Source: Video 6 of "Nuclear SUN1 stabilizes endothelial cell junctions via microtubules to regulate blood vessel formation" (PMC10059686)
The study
The authors remove or deplete SUN1, a LINC complex protein that links the nucleus to the cytoskeleton, in mouse, zebrafish and cultured human endothelial cells, and examine vessel sprouting, cell-cell junctions and the cytoskeleton.

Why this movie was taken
It is the SUN1-siRNA half of a pair; the other movie shows cells given non-targeting siRNA. Human umbilical vein endothelial cells (HUVEC) express EB3-mCherry from a lentivirus. EB3 is a microtubule tip protein; here it labels the microtubule lattice and is concentrated at growing tips. Left panel: the fluorescence in greyscale with manually made tracks drawn over it. Right panel: the tracks alone on black, with numbered dots. Colours seem to distinguish individual tracks (not explained in the caption). Microtubules at the cell periphery were tracked, ten per cell, each for at least 30 s, so a track need not span the whole movie. Spinning disk confocal, acquired every 500 ms for 120 s; the file may hold fewer frames than were acquired, so use the printed clock. Scale bar 5 µm according to the caption.

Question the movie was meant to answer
How do individual microtubules at the cell periphery grow and shrink over two minutes in a cell treated with SUN1 siRNA?

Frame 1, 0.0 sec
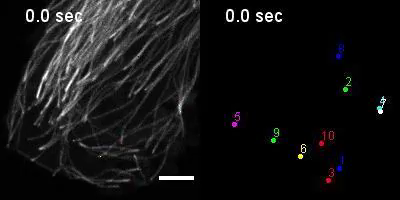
The system is the microtubule array at the edge of a single endothelial cell. Microtubules normally extend their plus ends outward from organizing sites near the nucleus and switch between growth and shrinkage, known as dynamic instability. GTP-tubulin at a growing end recruits EB3, which is lost when the end stops growing. Reaching the edge lets microtubules deliver cargo and regulate Rho signalling, contractility and junctions. SUN1 sits far from these tips, in the inner nuclear membrane, where it binds nesprins that connect to the cytoskeleton. The experiment asks whether depleting it alters tip behaviour at a distance.

In this SUN1-siRNA cell the array is still extensive. Dense, roughly parallel microtubules enter from the cell interior and splay into a sparser peripheral network. Many end in brighter EB3-rich stretches, probably growing tips, although EB3 also coats the lattice here, so brightness alone cannot prove growth. Near the margin several microtubules curve and run along the edge rather than ending head-on against it, perhaps deflected by the cortex or carried by actin flow. Ten ends are marked, two of them almost touching, but with no path yet, their growth or shrinkage is unknown. Any SUN1 effect needs the control cell for comparison.

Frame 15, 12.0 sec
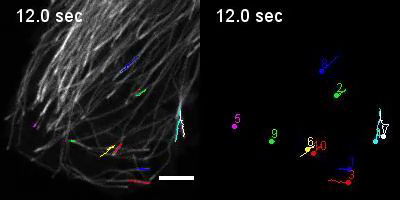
Neighbouring microtubules are behaving independently, as dynamic instability predicts when each end gains or loses its own stabilising cap. Most marked ends are growing. Tips 4 and 7 start side by side, follow a shared path along the lateral edge, then diverge after about 6 s, covering roughly 4–5 and 3–4 µm. Tip 8 advances about 3 µm outward, fastest at first. Tips 1 and 3 lengthen along the margin, supporting the idea that the edge guides growth rather than simply stopping it.

Tip 6 instead retreats about 2 µm toward the interior within 4.5 s, stalls, then slowly re-advances along nearly the same line. This is probably shrinkage followed by rescue, assuming its plus end faces outward. Tips 5 and 9 barely move, so they are probably paused. Tubulin assembly and rescue therefore still operate in this SUN1-siRNA cell; whether their rates or frequencies differ needs the control.

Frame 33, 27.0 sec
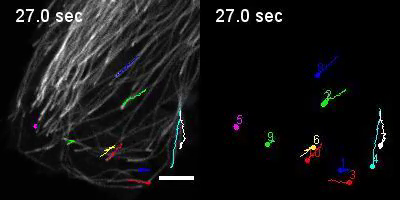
The peripheral microtubules are moving from mostly growth to a mix of growth, pause and shrinkage. Tip 4 adds about 3.5 µm along the lateral edge by roughly 19.5 s, close to 0.5 µm/s, then stops; its neighbour, tip 7, gains about 1.5 µm and slows over the same period. Cortical resistance or capture could hold both there, though the frames cannot tell which. Tip 3 also stays put at the margin, so edge contact need not trigger immediate disassembly.

Tip 1 holds, then loses about 1 µm from around 20 s, giving up most of its earlier growth. Tip 6 hovers, then jumps back more than 1 µm after 24.5 s, so its earlier rescue was short-lived; the cap it rebuilt was probably too weak to last. Adjacent tip 10 does the opposite, lengthening after about 22 s, which argues for control at each end rather than a shared local signal. Tip 2 grows steadily by about 2 µm, while tip 8 creeps forward and tip 5 stays paused.

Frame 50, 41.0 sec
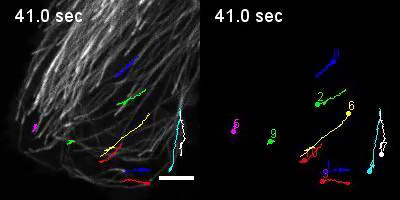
Shrinkage now dominates in four of the ten microtubules, while others grow or pause. Tip 6 makes the largest excursion, losing about 7 µm toward the interior at roughly 0.5 µm/s, with only a slowdown around 34–38 s and no rescue. Its GTP cap has probably gone, so GDP-tubulin keeps peeling away until something rescues it. Beside it, tip 10 gains less than 1 µm, then stalls.

Tip 3 begins slipping back along the margin after about 30 s and accelerates after 33.5 s, losing nearly 4 µm, more than its earlier gain. Edge contact had therefore delayed its disassembly rather than stabilised it for good. Tip 1 loses another 2 µm, and tip 8 switches from hovering to retreating almost 3 µm after about 32 s.

Tip 2 dips briefly, then advances about 1 µm. Tips 4 and 7 add roughly 1 µm each along the lateral edge, with tip 7 pausing from 32 s. The staggered onsets still favour control at individual ends.

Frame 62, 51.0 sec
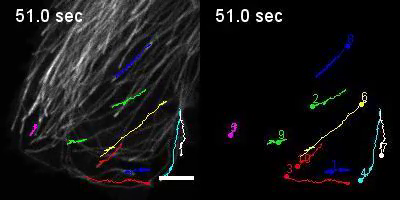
The four shrinking microtubules are now leaving disassembly at different times, so rescue still works in this SUN1-siRNA cell. Tip 6 loses another 3 µm until about 46 s, then reverses and slowly regrows about 0.7 µm. Tip 1 has already switched, regaining nearly 1 µm. Residual GTP-tubulin in the lattice or rescue factors such as CLASPs can restart growth in other systems, but neither is visible here.

Tip 3 retreats another 5 µm along the margin at about 0.5 µm/s, slowing only after 49.5 s. Tip 8 loses about 3 µm, mostly in a burst around 46–47.5 s, then holds. Tip 9 breaks its long pause, moving over 2 µm by 46 s and returning about halfway more slowly, probably a brief catastrophe and rescue.

Meanwhile tip 4 grows almost 2 µm around the curved edge, tips 10, 2 and 5 advance about 1 µm or less, and tip 7 stays paused, so growth persists beside disassembly.

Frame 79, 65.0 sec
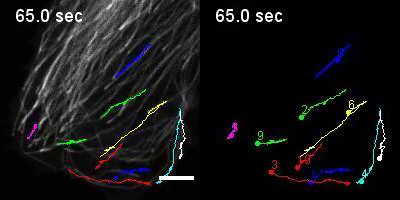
The balance has swung back toward growth, with shrunken microtubules rebuilding rather than disappearing. Tip 6 regrows about 2 µm outward at a steady 0.15–0.2 µm/s, so this rescue has outlasted its first. Tip 8's hold also ends in rescue: it regains over 2 µm, slowing after 60 s. Tip 9 adds about 3 µm at close to 0.2 µm/s and passes its earlier limit, supporting a brief catastrophe followed by rescue. Tip 2 hesitates, then gains about 2 µm, mostly after 58.5 s.

Tip 3 loses nearly 2 µm by 53.5 s, slows and stalls around 60 s, with only a slight reversal since. Tip 1 holds until about 58.5 s, then retreats roughly 3 µm at near 0.5 µm/s, so its rescue did not last. These losses outpace the regrowth, as expected when an uncapped GDP lattice peels apart.

Tips 4 and 5 edge forward and slip back by about 0.5 µm or less, while 7 and 10 are nearly paused.

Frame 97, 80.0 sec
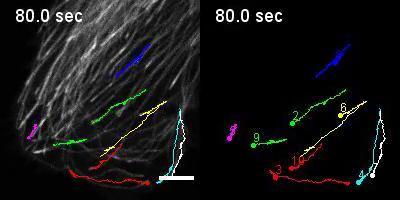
Growth now prevails at most ends, while microtubule 1 continues to disassemble until about 77.5 s. Tip 1 retreats another 7 µm along the margin, following the route tip 3 took earlier and averaging between 0.5 and 0.6 µm/s, with a brief hold near 73–75 s and then a burst of about 1 µm/s. It stalls from 77.5 s and its track ends after 79.5 s. This qualifies the idea that shrunken microtubules were all rebuilding, but a stall followed by the end of tracking does not prove complete depolymerisation.

Tip 1 passes close to tip 3 just as tip 3 slowly regrows, by nearly 1 µm. Opposite behaviour in the same patch of cytoplasm again points to the state of each end's cap. Tip 6 extends its rescue by about 1.2 µm, slightly off its former path, so new lattice need not retrace the old.

Tip 7 leaves its long pause and advances about 2.5 µm along the lateral edge in bursts; cortical contact had probably slowed it reversibly. Tip 2 gains about 1.5 µm, mostly after 70 s; tip 9 advances slightly, then pauses; tip 10 advances late. Tips 4 and 8 mainly fluctuate.

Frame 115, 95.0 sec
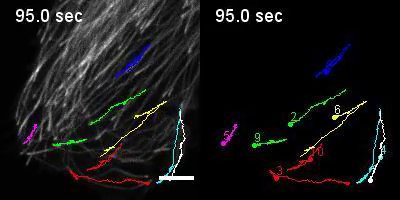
Two long-lived peripheral ends now undergo catastrophe while most others grow or hold. Tip 4 slips back slowly after 82.5 s, then accelerates from about 87.5 s, losing nearly 5 µm overall and reaching 0.6–0.8 µm/s. Tip 10 first creeps forward by about 0.5 µm, then retreats more than 3 µm after 87.5 s, also accelerating. A gradually weakening cap followed by rapid loss of GDP lattice would fit both. Tip 4 ends near tip 7's path rather than on its own, so its lattice may have shifted sideways, though two such close ends are easy to confuse.

Tip 7 gains almost 1 µm by 85 s, then stays put as its neighbour collapses, so sharing the edge does not impose a shared fate. Tip 9 loses about 1 µm by 85 s and rebuilds most of it by 92.5 s, another brief catastrophe and rescue. Tip 8 advances 1.5–2 µm, tips 5 and 6 about 1 µm, while 2 and 3 are nearly paused.

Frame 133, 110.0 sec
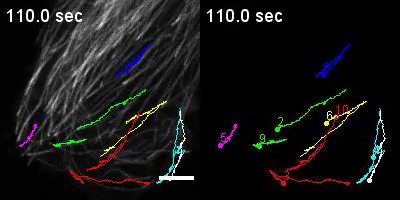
Two catastrophes that began together now have different outcomes: microtubule 4 is rescued, while microtubule 10 keeps disassembling until about 108 s. Tip 4 loses another 1.5 µm by 97.5 s, holds, then edges back outward, gaining about 1 µm after 107.5 s. It holds where an untracked microtubule, its end rich in EB3, grows in from the cell interior, crosses both marked paths and reaches past tip 7's by 110 s. Stressed or repaired lattice can hold GTP-tubulin that aids rescue in other systems (PMC7611741), but nothing here shows that the crossing caused this one, and so close a neighbour also makes a switch between ends possible. The regrowth shifts toward the inner side of tip 7's path, which fits lateral movement of the lattice. Tip 7 stays paused.

Tip 10 retreats almost 8 µm, averaging near 0.6 µm/s, quickest at first and again after 105 s. It crosses tip 6's old path and stops where it meets the newer one; a hold this brief does not establish rescue.

Tip 6 meanwhile grows about 1.5 µm, mostly after 100 s, and tip 2 gains about 2 µm steadily. Tip 3's slow recovery resumes, adding about 1 µm, mainly after 105 s. Tips 5 and 8 gain slightly, and tip 9 slips back about 0.6 µm.

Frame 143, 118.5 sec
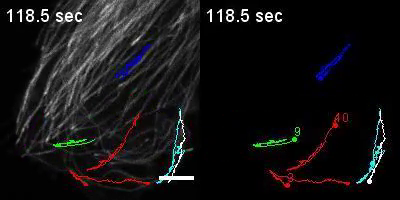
Catastrophe now takes two ends that had held near the edge, while microtubule 10 is rescued. Tip 9 retreats about 5 µm inward at a fairly steady 0.6 µm/s, past the point where it was first marked. Its earlier catastrophes were brief and rescued, but this one is still running. Tip 5, long paused or creeping forward, peels back about 2.5 µm, almost all after 113.5 s and at close to 1 µm/s, before its track ends by 117 s. Tip 9 shrinks at the usual pace of earlier retreats and tip 5 at the pace of their brief bursts, both as expected if uncapped GDP lattice is coming apart.

Tip 10 creeps back outward by more than 1 µm along its old path, so the hold where it met tip 6's path did lead to rescue, though the crossing need not have caused it. Tip 4's rescue also lasts, with about 1 µm regained; tips 3 and 8 add slightly less, and 7 stays paused. Tips 2 and 6 were nearly still before their tracks ended, so their loss is not evidence of disassembly. Growth, catastrophe and rescue all persist in this SUN1-siRNA cell; whether their balance is altered needs the control.

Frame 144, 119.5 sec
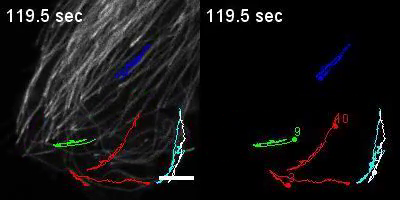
Microtubule 7 probably enters catastrophe in the final second, after pausing along the lateral edge since about 85 s. Its tip pulls back almost 1.5 µm toward the interior along its own path, two to three times the average speed of earlier retreats but no faster than their briefest bursts, such as tip 8's near 46 s. Sudden loss of a weakened cap would fit, as would release from the cortex, but so short a retreat could also include a correction in the manual tracking. Neighbouring tip 4 holds or advances only slightly, so the two again behave independently at the same edge.

Tip 9's collapse, described earlier as still running, has stopped for this second, though that is too brief to tell a pause from rescue. Tip 10 also holds, and tip 3 barely moves. The movie ends with these fates unresolved. Long pauses in this SUN1-siRNA cell can still give way to shrinkage; whether depletion makes that more likely requires the control cells.

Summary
Microtubules at this SUN1-siRNA endothelial cell's edge undergo dynamic instability, each end switching among growth, pause and shrinkage, probably as its GTP-tubulin cap is gained or lost. Most marked ends grew at first, some guided along the edge; tip 4 reached about 0.5 µm/s by 19.5 s. Between 27 and 41 s, four ends (1, 3, 6, 8) shrank at staggered times, tip 6 by about 7 µm. All four later reversed: 6 at about 46 s, 8 soon after, and 3 slowly from about 60 s, while tip 1's rescue failed and its track ended, stalled, after 79.5 s. Growth prevailed at 65–80 s. Catastrophes took tips 4 and 10 from about 87.5 s, then 9 and 5 after 110 s; 4 and 10 were later rescued. Tip 2 gained about 11 µm with only brief reversals. Neighbours often behaved oppositely, suggesting control at individual ends.

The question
The movie answers clearly for these ten microtubules in one cell: they grow in bouts at about 0.1–0.5 µm/s, pause for seconds to tens of seconds, and often shrink several micrometres at an average of 0.5–0.6 µm/s, with bursts of 1–2 µm/s. Rescue is common but sometimes short-lived, and tips 3, 6 and 10 each lost 11–12 µm first. The 41 s frame shows tip 6's collapse, 65 s shows regrowth beside tip 3's long loss, and 110 and 119.5 s show late catastrophes and rescues. It answers only partly for SUN1-depleted cells generally, and not whether depletion changes the behaviour. Ends in the paired control cell also grow, pause, shrink and recover, with a longest tracked retreat of only about 5 µm, but one cell each cannot establish an effect. Manual tracking, tracks that end early, an untracked microtubule crossing where tip 4 turned, and EB3 on the lattice limit precision.

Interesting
1. Rescued microtubules can regrow off their old paths: tip 6 after about 75 s and tip 3 by 110 s, each by 1 µm or more, whereas tip 10 retraced its own. Lattices may swing sideways, or new growth may be steered differently. Fairly sure of the paths, unsure of the cause. Image tubulin with actin, and test actomyosin inhibition.

2. Regrowth after rescue was slow (tips 6, 8 and 9, about 0.2 µm/s) beside the first growth of tips 3, 4 and 7 (0.3–0.4 µm/s). However, tips 2 and 10 grew as slowly before any long retreat, so rescue need not be the reason; growth factors at each end, or its surroundings, may set the speed. Low confidence, with few ends compared. Measure EB3 comet intensity and speed before and after rescue, in both siRNA conditions.

3. The edge guides and holds ends without protecting them: tips 3, 4 and probably 7 shrank after pausing there, although neighbours 4 and 7 had separate fates. Cortical capture may be reversible and local. Moderately sure. Label CLASP or other capture proteins, compare dwell times with control cells, and deplete the capture factors.

